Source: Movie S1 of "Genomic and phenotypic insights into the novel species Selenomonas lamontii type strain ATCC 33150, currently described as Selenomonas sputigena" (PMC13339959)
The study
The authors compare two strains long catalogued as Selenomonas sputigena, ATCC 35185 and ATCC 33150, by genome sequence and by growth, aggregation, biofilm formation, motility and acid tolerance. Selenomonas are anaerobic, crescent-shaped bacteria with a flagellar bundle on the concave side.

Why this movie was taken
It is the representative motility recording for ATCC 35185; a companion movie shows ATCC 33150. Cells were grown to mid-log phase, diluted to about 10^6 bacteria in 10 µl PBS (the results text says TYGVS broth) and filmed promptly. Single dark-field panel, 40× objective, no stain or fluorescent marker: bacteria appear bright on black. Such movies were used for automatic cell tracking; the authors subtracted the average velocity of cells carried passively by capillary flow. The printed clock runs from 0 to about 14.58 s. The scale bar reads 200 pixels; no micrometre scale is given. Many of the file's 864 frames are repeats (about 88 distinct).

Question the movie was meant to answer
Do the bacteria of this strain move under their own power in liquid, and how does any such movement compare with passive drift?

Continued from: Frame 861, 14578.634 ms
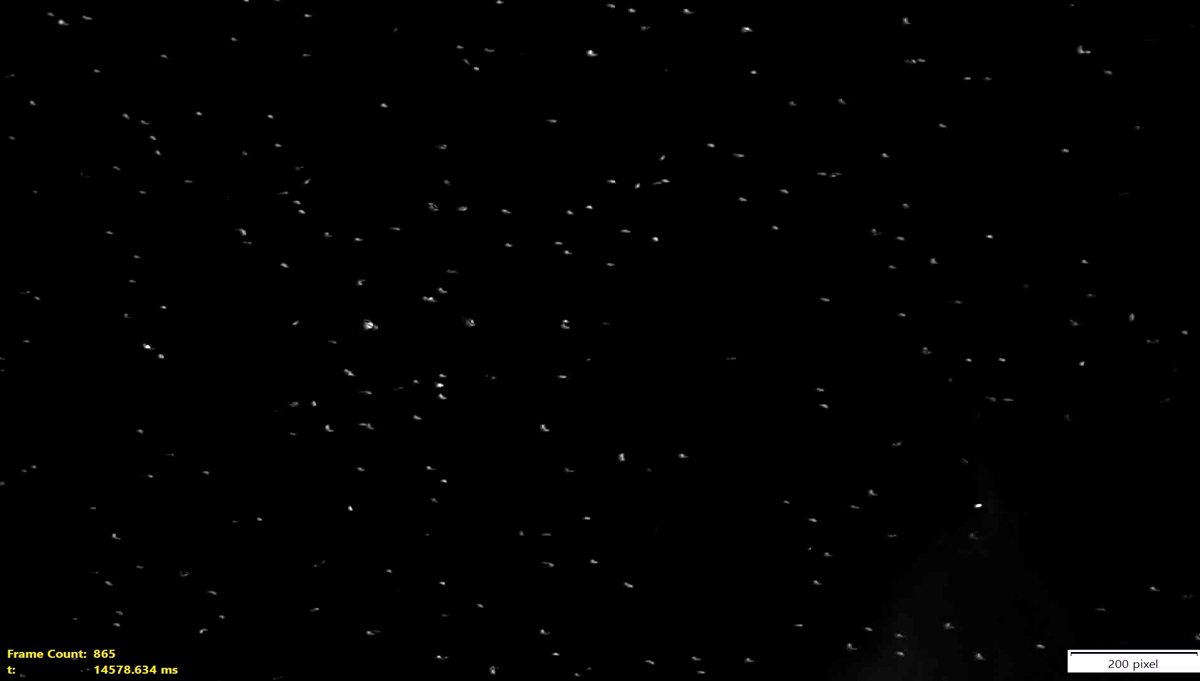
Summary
*S. sputigena* cells of ATCC 35185 hang in liquid as mostly single, short or bent bodies. In this genus, rotating flagella would have to push a cell faster or in other directions than the surrounding fluid. Throughout the movie (0–14.58 s), free cells instead share one heading to within a few degrees. A typical cell covers about half a body length per second at a nearly unchanged pace, and some are slower or faster. I saw no clear reversal, sharp turn or sprint. Roughly one body in six stays in place from 0 to 14.58 s, probably attached or in nearly still fluid near a surface, and a few slow drifters come to rest during the movie. Passing cells meet, overlap and sometimes part: one drifting cell reached a stationary neighbour by 6.78 s, crossed it by 8.65 s and had moved clear by 10.51 s. Many cells brighten, dim or change outline without changing course, probably by rolling or shifting depth. The brightest aggregate turns from a two-part arc into a ring with a tail by 8.65 s and then keeps that form, almost in place.

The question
The movie answers this for the filmed cells: they are carried, with no powered swimming detected. Frames at 0, 3.39, 8.65, 12.37 and 14.58 s show free cells displaced along one heading while stationary neighbours provide fixed references, and the sideways scatter of drifting cells is no larger than that of resting ones. The companion movie of ATCC 33150 shows what swimming looks like in this assay: its cells head in many directions and change orientation within fractions of a second. After 0.85 s about 98% of bodies here still have a body within about one cell length of their old position, against about a quarter there. Weak thrust could still hide within the drift, and differing fluid speeds at different depths could explain the faster and slower cells. About six distinct frames per second would also miss rapid wobbling. This single recording cannot show whether flagella are absent, idle or de-energized, or establish that the strain is non-motile; attached cells of the same strain have been filmed tumbling (PMC10202936).

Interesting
First, stationary and drifting cells coexist. Subtracting one average velocity would give stationary cells an apparent upstream motion and fast-layer cells a downstream one, mimicking motility. I am confident that the speeds differ, less so about depth as the cause. Killed cells or beads, tracked by depth, would test this.

Second, some bodies seem to land. About six slow drifters, including the brightest aggregate, slow to rest or nearly so, one by about 3 s and others between about 5 and 12 s, while most free cells keep about 93% of their early speed. One slow drifter swings across the flow, becomes bright and compact, and stops by about 9 s. I saw no resting cell break free. I am confident that they slow, moderately confident that a surface holds them, since very slow fluid next to it could look similar. Longer side-view imaging and gentle flow pulses could distinguish these.

Third, some encounters end in separation. In one two-part body present at 0 s, one member slides downstream by 14.58 s while its neighbour stays. Contact may be too weak or brief for adhesion, or the cells may lie at different depths. I am confident that they separate, not that they touched. Three-dimensional imaging at several densities would test this.

